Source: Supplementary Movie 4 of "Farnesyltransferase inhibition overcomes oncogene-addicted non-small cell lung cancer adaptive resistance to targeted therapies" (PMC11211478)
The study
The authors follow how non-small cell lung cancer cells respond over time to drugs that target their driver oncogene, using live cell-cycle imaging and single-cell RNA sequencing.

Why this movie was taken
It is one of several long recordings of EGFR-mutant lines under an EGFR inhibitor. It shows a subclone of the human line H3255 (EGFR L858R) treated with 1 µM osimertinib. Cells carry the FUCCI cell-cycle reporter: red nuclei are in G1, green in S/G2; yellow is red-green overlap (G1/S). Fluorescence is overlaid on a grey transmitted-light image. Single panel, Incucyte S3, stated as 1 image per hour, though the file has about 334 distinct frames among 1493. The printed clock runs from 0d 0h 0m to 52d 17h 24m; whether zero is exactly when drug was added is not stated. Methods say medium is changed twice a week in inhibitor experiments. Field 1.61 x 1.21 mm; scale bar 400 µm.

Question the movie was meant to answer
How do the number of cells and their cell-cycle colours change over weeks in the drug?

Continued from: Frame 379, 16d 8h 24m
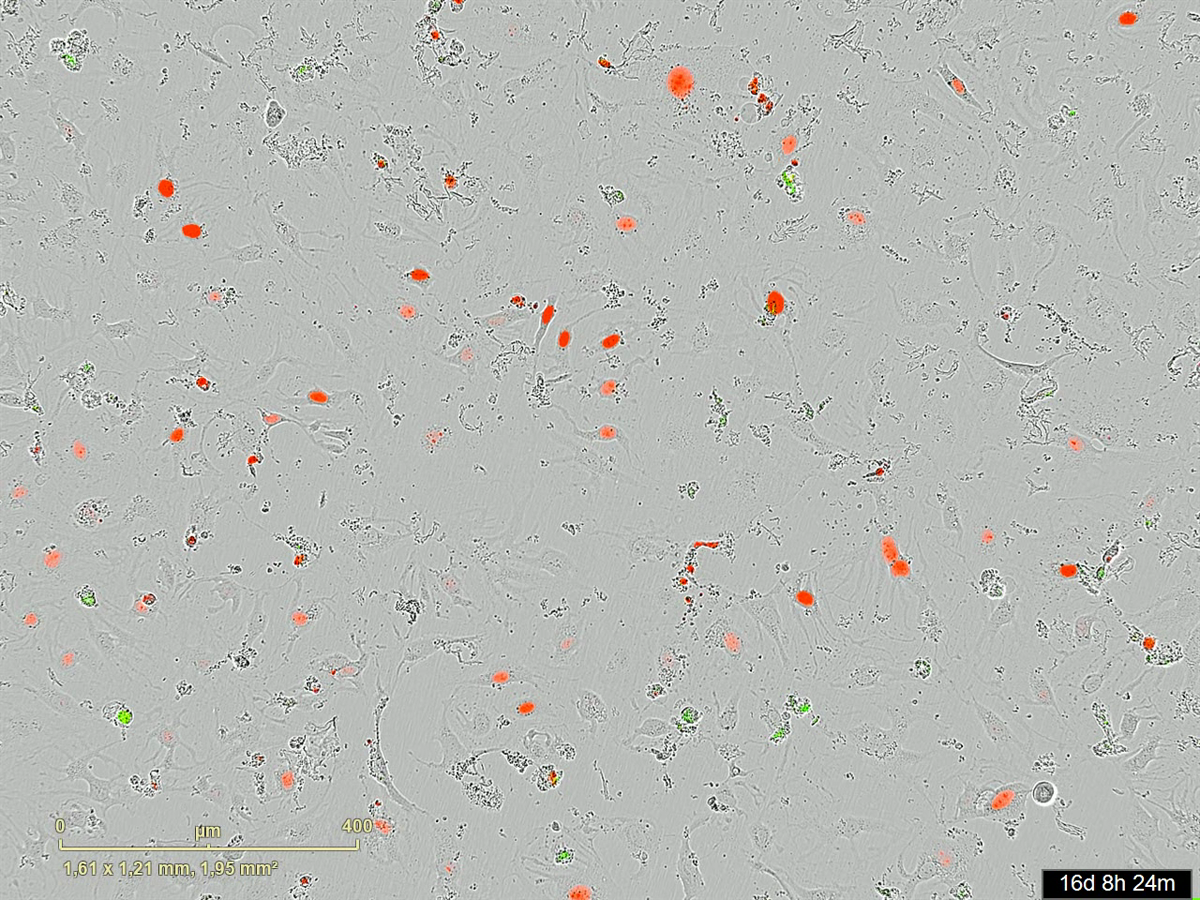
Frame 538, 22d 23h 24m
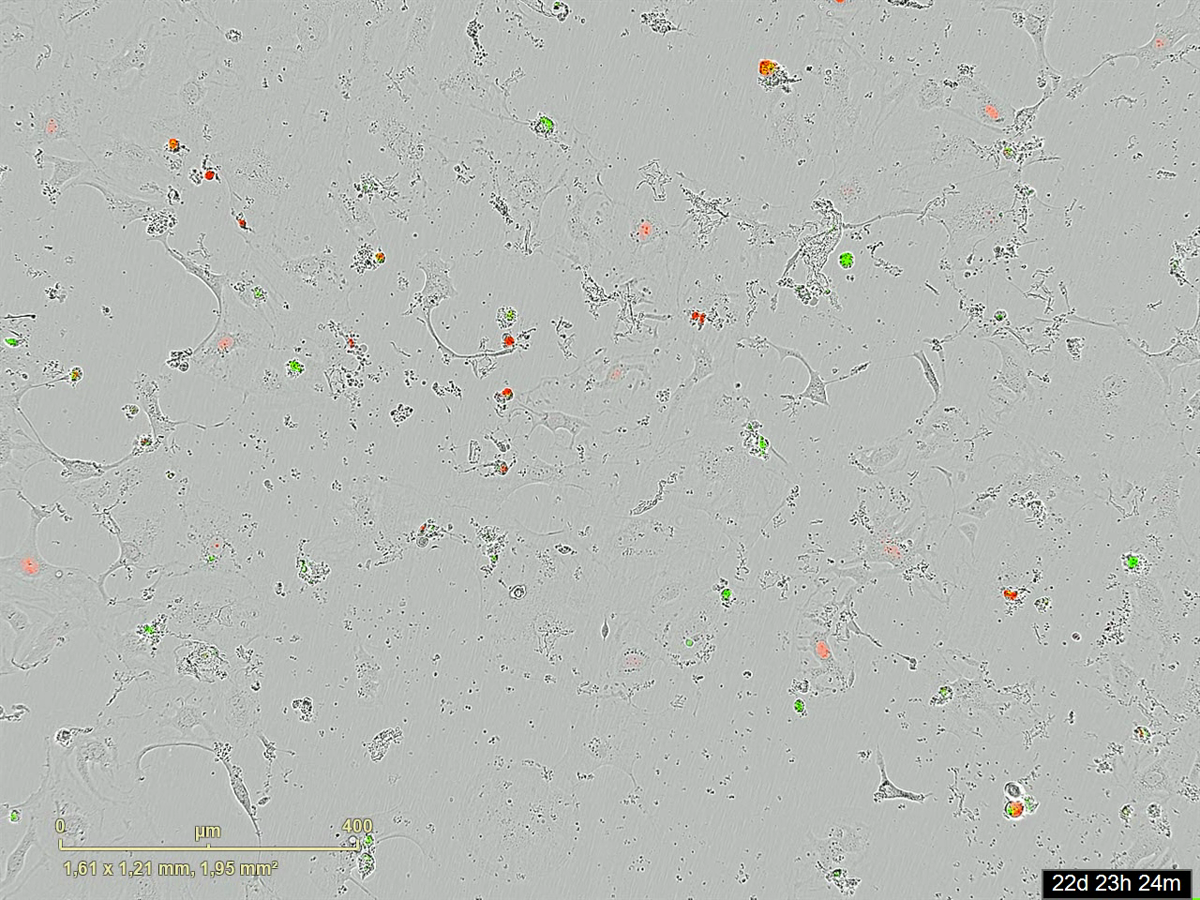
H3255 cells with the strongest G1 signal continue to die after more than two weeks without visible cycling, so tolerance remains temporary for many. Two neighbouring G1 cells in the upper left keep compact nuclei until about 20d 17h, then shrink into granular remnants by 22d 23h. In the lower right, another G1 cell contracts by 20d 17h and shows mixed signal by 21d 20h, again linking overlap to dying cells rather than S entry. Debris thins around 18 and 20 days, probably at medium exchanges, then accumulates again.

Other cells fade while staying attached. The right-hand bilobed G1 giant gradually dims to patchy signal without gaining S/G2 reporter, and a nearby G1 nucleus dims too. Falling reporter expression or biosynthesis may explain this better than cycling. Many faint or unlabelled cells remain spread, though some have contracted into spindles or taut arcs. S/G2-channel signal now stands out mainly in compact granular bodies, so it does not show regrowth.

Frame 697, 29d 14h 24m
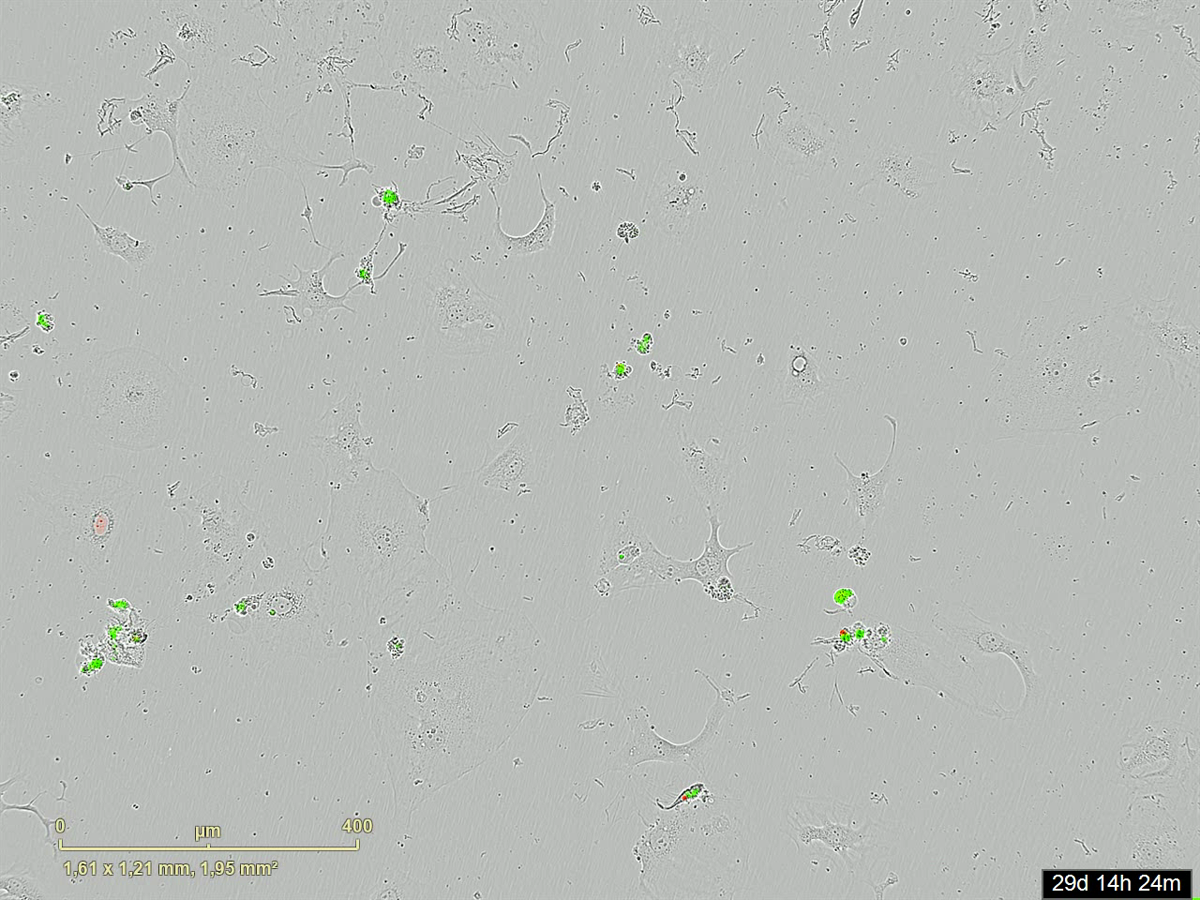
The H3255 population is being reduced to sparse, flattened survivors with little or no reporter, and still shows no sign of regrowth. The G1 nucleus above the centre stays large and flat through 26d 5h, but by 27d 8h a compact, granular body with mixed signal occupies its place. This fits another late death, again with overlap arising in a dying cell rather than at S entry. The lower-right G1 nucleus fades by 27d 8h and is no longer visible at 29d 14h; reporter loss, death or movement could explain that.

Debris then clears by 29d 14h, probably through medium exchange, exposing broad, thin cells with visible nuclei and nucleoli. Their continued attachment suggests EGFR-independent survival, perhaps through integrin or other receptor signalling, but their cycle phase is unreadable. One G1 nucleus now lies at the left, where none was evident earlier, so its cell may have moved in or regained reporter. S/G2-channel signal remains mainly in granular bodies, and no division is apparent.

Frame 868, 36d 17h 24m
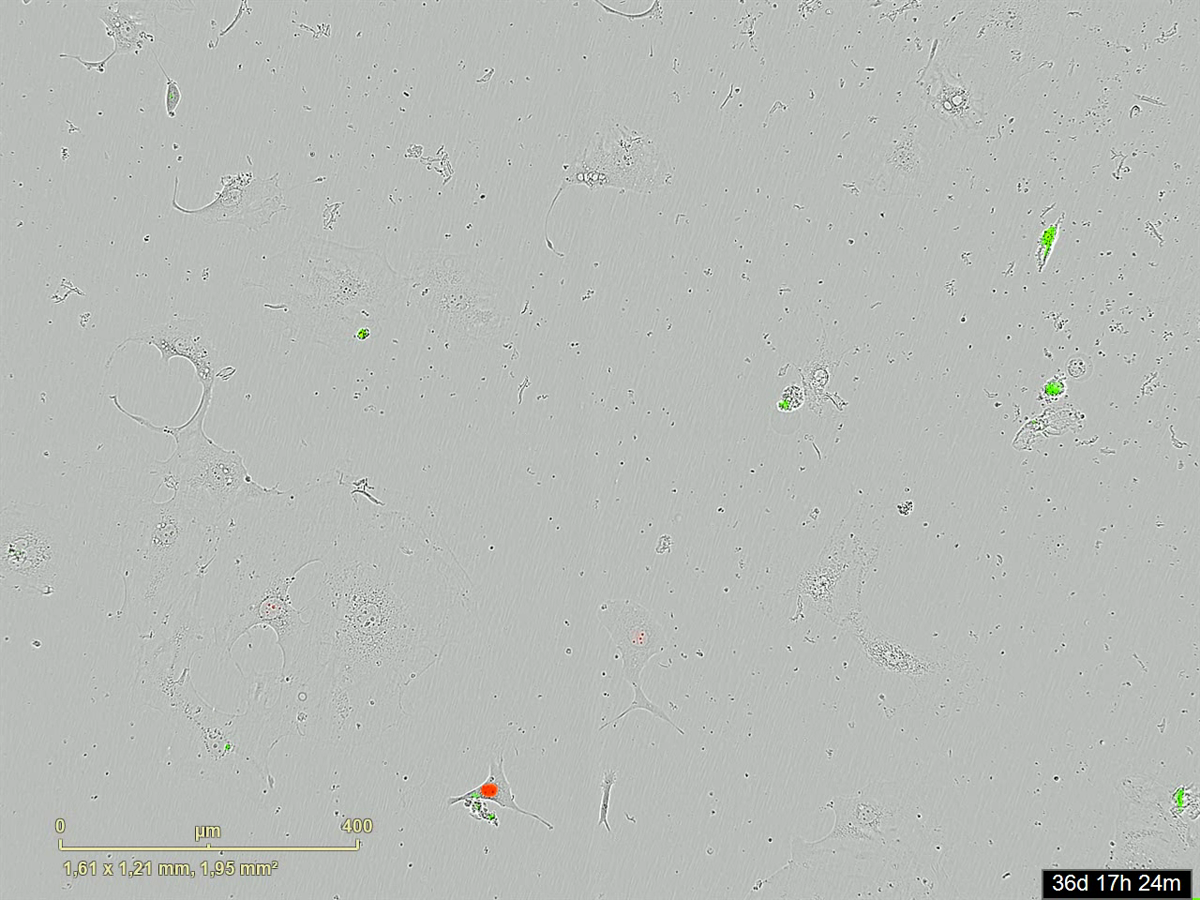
The H3255 survivors remain sparse and show no visible division, but they are still alive and moving. They extend long, taut processes and shift position, so they are not simply inert remnants.

Two flat cells carry faint, speckled G1 signal. The one near the centre keeps it from about 33 days onward without gaining S/G2 reporter, consistent with prolonged G1 arrest. A much brighter G1 cell crawls in across the lower edge of the field at about 34d 14h and wanders for two days with its nucleus steadily bright, reaching its present place as a compact, branched cell by 36d 17h. Its steady signal and independent path show a living, motile G1 cell; it is neither a new division product nor a cell regaining reporter here, and it shows that survivors outside this field can retain strong reporter.

Several flat cells contain large, clear vacuoles. One to the right of centre has a single vacuole at 29d and two by 33d, perhaps from disturbed lysosomal or macropinocytic traffic under stress.

The paired round S/G2-positive bodies stay put for over a day, then vanish along with other debris between 34d 14h and 34d 17h, fitting corpses cleared at a medium exchange.

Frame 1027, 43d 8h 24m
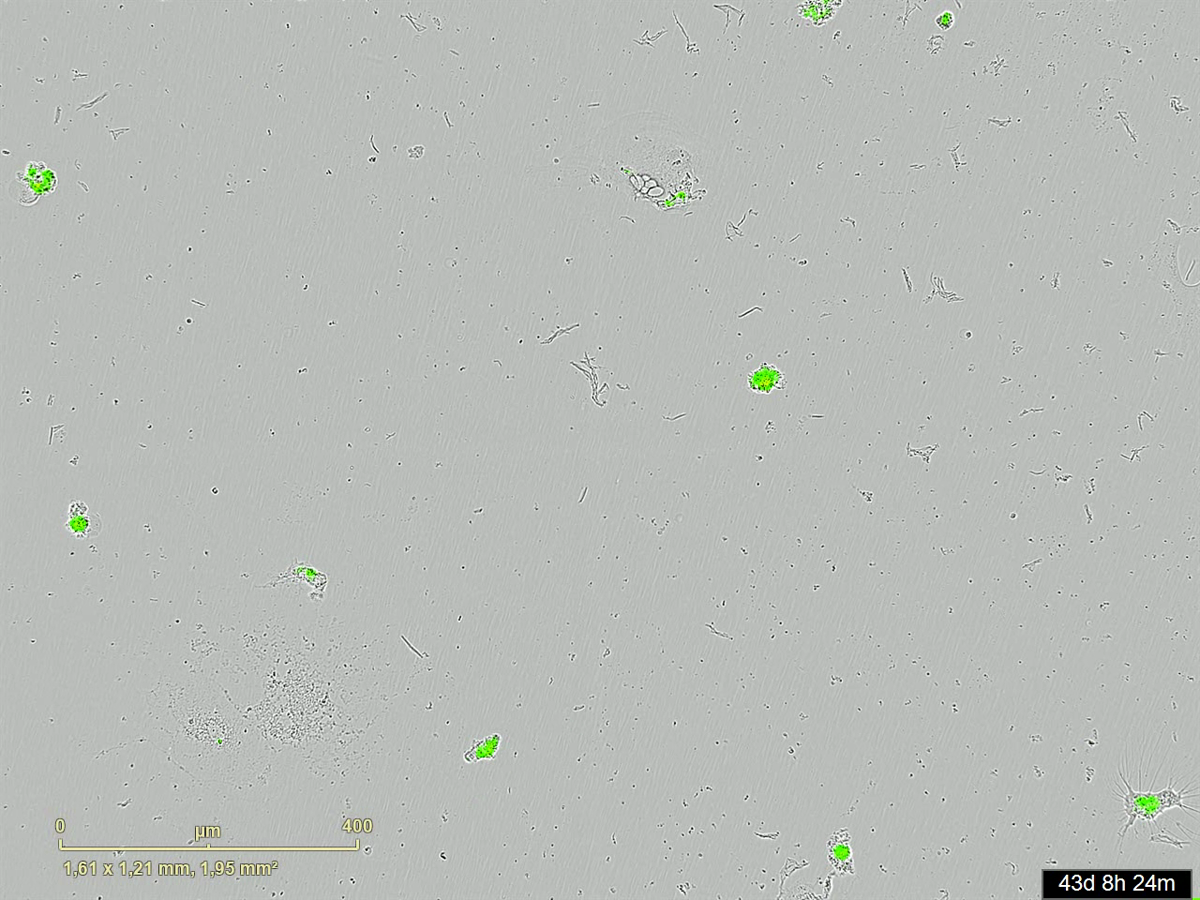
The last visible H3255 survivors are now mostly dying, so what looked like drug tolerance was, for most cells in this field, long-delayed death. The bright, motile G1 cell keeps crawling until about 37d 11h, then shrinks within several hours into a compact body with both signals by 37d 20h. It thus died soon after active migration and while still strongly G1-positive, and again the overlap is not S entry.

Flat cells on the right are largely gone by 39d 23h; much of the material there is lost at once between 38d 17h and 38d 20h, probably at a medium exchange, so weak adhesion may have contributed. One pale cell near the top there appears to draw into a taut arc beside granular bodies, and the arc is lost by 41d, as if adhesion fails while contractility persists.

A faint speckled G1 nucleus remains at lower left at 41d but not at 43d 8h. One thin, granular cell area persists there, and a flat cell above the centre carries a cluster of large vacuoles, perhaps from failing lysosomal traffic. At lower right, a cell contracts onto retraction fibres.

The S/G2-channel signal is in compact, granular bodies, probably autofluorescent corpses, and no division or regrowth is visible.

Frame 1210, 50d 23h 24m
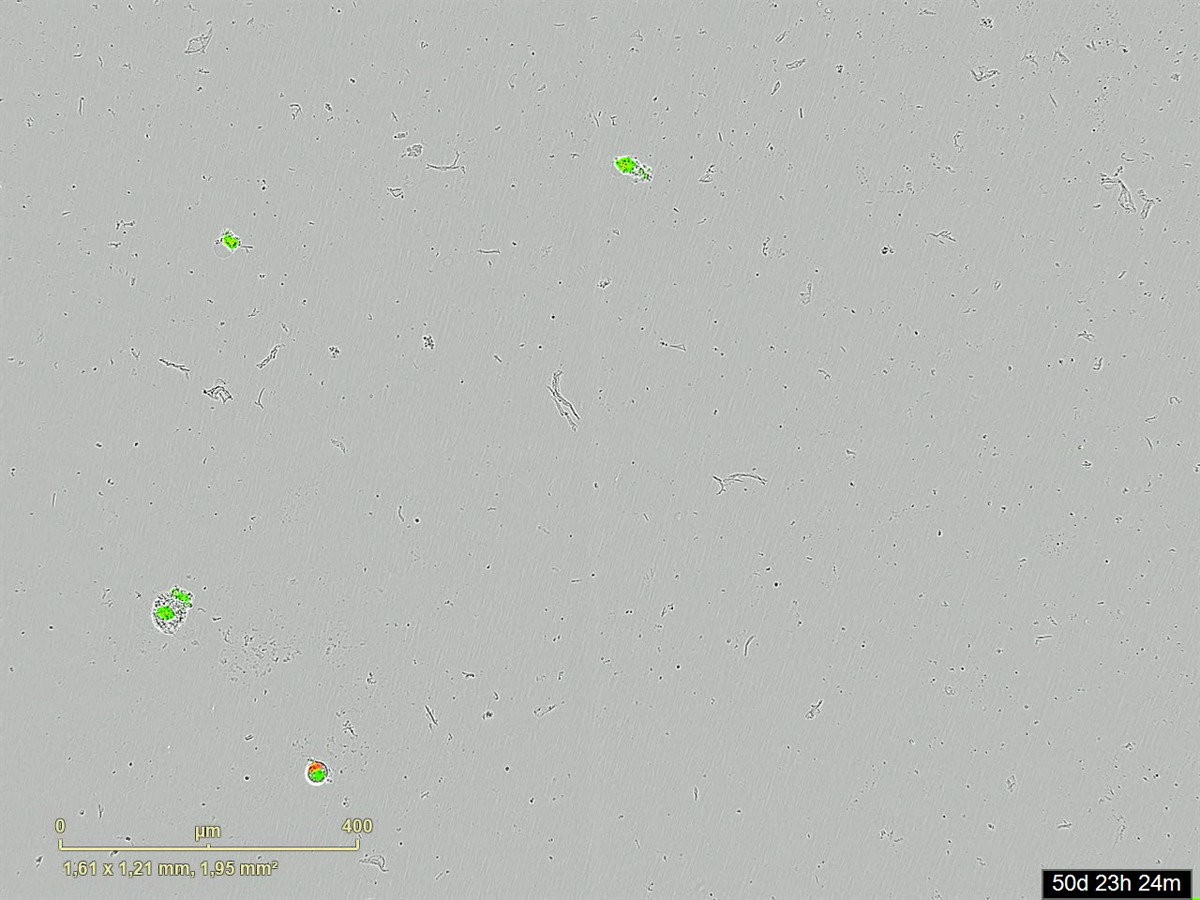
The H3255 population in this field has effectively died out: by 50d 23h no convincingly attached, living cell remains, and none has regrown. The vacuolated survivor lasts longest. By 44d 5h its vacuoles have ballooned into large, clear, thin-walled compartments, and by 45d 14h it is compact. The field is then swept of most bodies, probably by a medium exchange, but this cell stays; over the next half day its vacuoles shrink and it flattens again, and at 46d 17h it is a broad, thin crescent with a visible nucleus. Vacuolation was therefore reversible, fitting disturbed lysosomal or osmotic traffic relieved by fresh medium, and not itself fatal. By 46d 23h it has collapsed into a granular ball, later pushing out a clear bleb.

That ball gains S/G2-channel signal within 6 h of being a flat, unlabelled cell, strong support for the view that such signal marks dead cells here and not S phase.

The lower-right cell on retraction fibres goes in the 45d sweep, and the thin granular area at lower left leaves only a faint patch of particles, probably a residue. The field is almost bare at 49d 17h, probably after another exchange. Compact S/G2-channel bodies then appear where no cells had been, so they are likely drifting corpses. One round body holds G1 and S/G2 signals in separate parts and shifts between frames, also fitting a loose dead cell. Survivors outside this field cannot be excluded.

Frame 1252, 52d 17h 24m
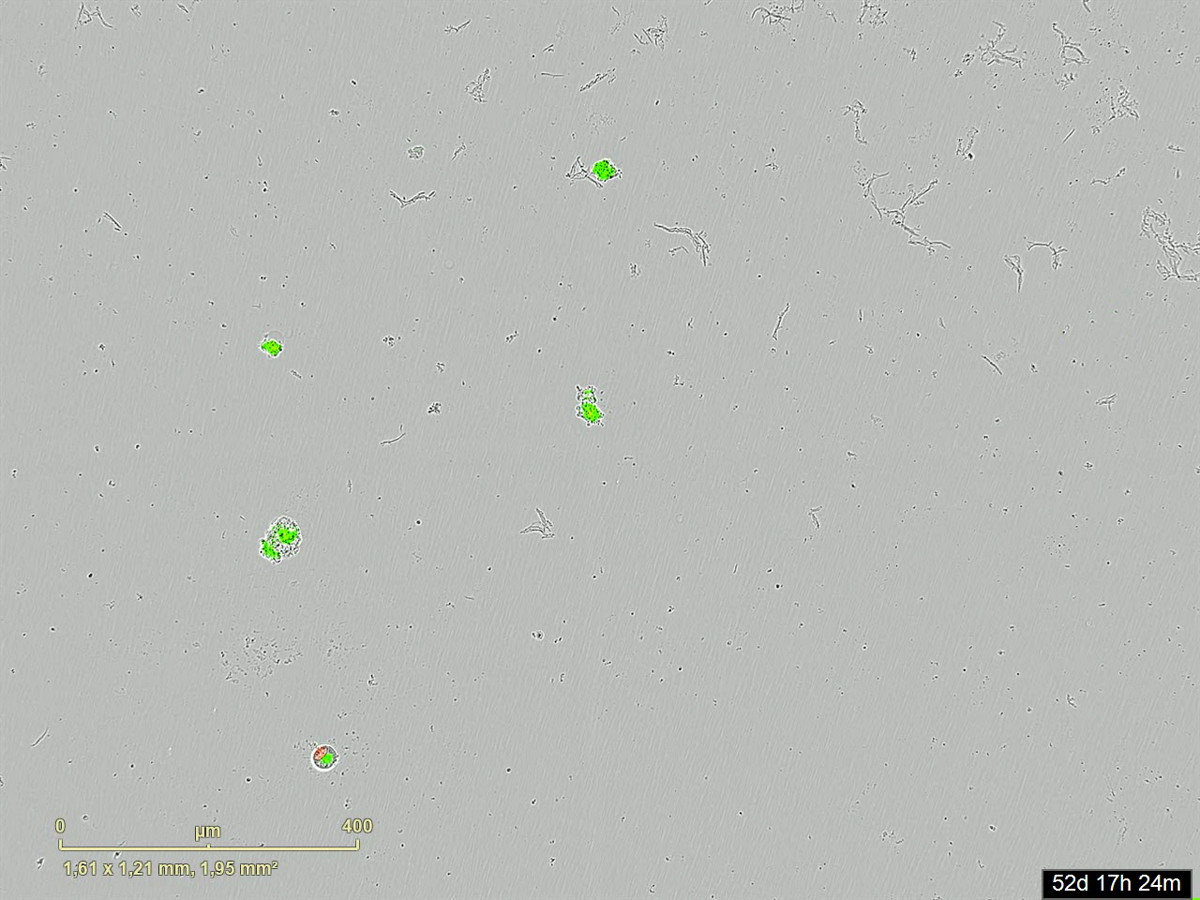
The H3255 population shows no recovery by 52d 17h: no spread cell, S entry or division is visible. The remaining S/G2-channel bodies behave as loose corpses. They barely move until 51d 20h, then within about 6 h all but the round two-signal body shift by tens of micrometres or more, in different directions, while the adherent particle residue stays put, and they hold nearly still again afterwards. Living cells would crawl independently over time and extend lamellae, so a brief movement of the fluid fits better. Debris is not cleared as at the earlier suspected medium exchanges, so gentler disturbance of the plate is likelier. The extra body near the centre has a granular tail like the one previously near the top, so that corpse probably drifted down and another drifted in; it is not a daughter cell. The round body with separate G1 and S/G2 signals only turns and shifts slightly.

Fine branched filaments change position and become more frequent at the upper right, without cell bodies. They could be debris or precipitate, though contamination cannot be excluded.

In this field, G1 arrest and prolonged survival thus delayed death but led to no visible regrowth. Rare survivors elsewhere remain possible, and without an untreated control the late deaths cannot be pinned on osimertinib alone.

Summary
H3255 cells rely on mutant EGFR both to leave G1, through ERK and cyclin D, and to restrain death proteins such as BIM. Over the first 12 h the cells attach and spread. They then keep cycling: labelled nuclei increase, giant nuclei pass from G1 through overlap into S/G2, mitosis-like figures appear, and S/G2 nuclei peak at 2d 18h. From about 2d 21h many cells shrink, bleb and fragment, and S/G2 nuclei fall by about nine tenths within a day, as expected if EGFR signalling is lost. By 4d 3h the attached survivors are overwhelmingly in G1. Their G1-labelled nuclei rise to about 430 near 5d 4h, then fall steadily; a few cells still enter S around days 6-7 but found no colony. Several G1 giants last until nearly 11-12 days before dying, and by 23 days most remaining cells are flat, with faint or no reporter. Sparse survivors still move at 36 days, most are dying by 43 days, and the last spread cell collapses at about 46d 20h. The field stays without living cells to 62d 17h, where the recording ends. Arrest therefore postponed death in this field.

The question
The movie answers this clearly for overall cell number and partly for cell-cycle state. Roughly 330 G1 and 190 S/G2 nuclei (0d) become about 455 and 195 (2d 6h), then 360 and 25 (4d 3h), 250 and 2 (9d 17h), and 16 G1 (22d 23h), the last years of reporter-positive life giving way to none by 50d 23h. The change to nearly all G1 on days 3-4 comes mainly from S/G2 cells disappearing, by death, division or washing at medium changes, since G1 numbers do not rise during it; only afterwards do G1-labelled nuclei increase. At least two attached cells enter S at 5d 22h and 7d, and both later round up without identifiable daughters, so arrest is strong but not absolute. Cycle state is less certain later, because unlabelled survivors cannot be staged and most late S/G2 or overlap signal sits in granular corpses. The PC9 recording from the same series shows what regrowth looks like: after a similar collapse, a colony with S/G2 nuclei expands there from about day 10. Nothing like it appears here. The movie cannot prove osimertinib caused this: PC9 also grows for about two days first, so clock zero is probably not drug addition, there is no untreated control, and this is one field.

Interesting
First, one flat S/G2 cell near the left edge persists from about day 4 to 11d 17h without dividing and then collapses within 3 h; a neighbour does so at 8d 10h. This could be a stall outside G1, from DNA damage or checkpoint signalling, for example. I am fairly sure of the persistence, less of the cause. EdU, γH2AX and cyclin B1 staining would test it.

Second, two G1 cells enter S after days of near-complete arrest, stay in S/G2 for about a day, then round up, one with its signal in a metaphase-like bar. They may be rare cycling survivors, perhaps using residual or bypass signalling, that fail in mitosis. The S entries are fairly certain, the outcome is not. Imaging every few minutes with a histone marker, plus phospho-ERK and cyclin D staining, would separate division from death.

Third, one late survivor fills with large vacuoles (43d 8h), balloons by 44d 5h, yet loses most of them and spreads again after an apparent medium exchange, dying only days later (46d 23h). Reversible lysosomal or osmotic disturbance is possible; confidence is low from one cell. Lysosome dyes, dextran uptake and timed medium changes would test it. Survivors also lose G1 reporter while attached, as in the giant that dims between 14 and 16 days, so a constitutive nuclear marker is needed to count them.

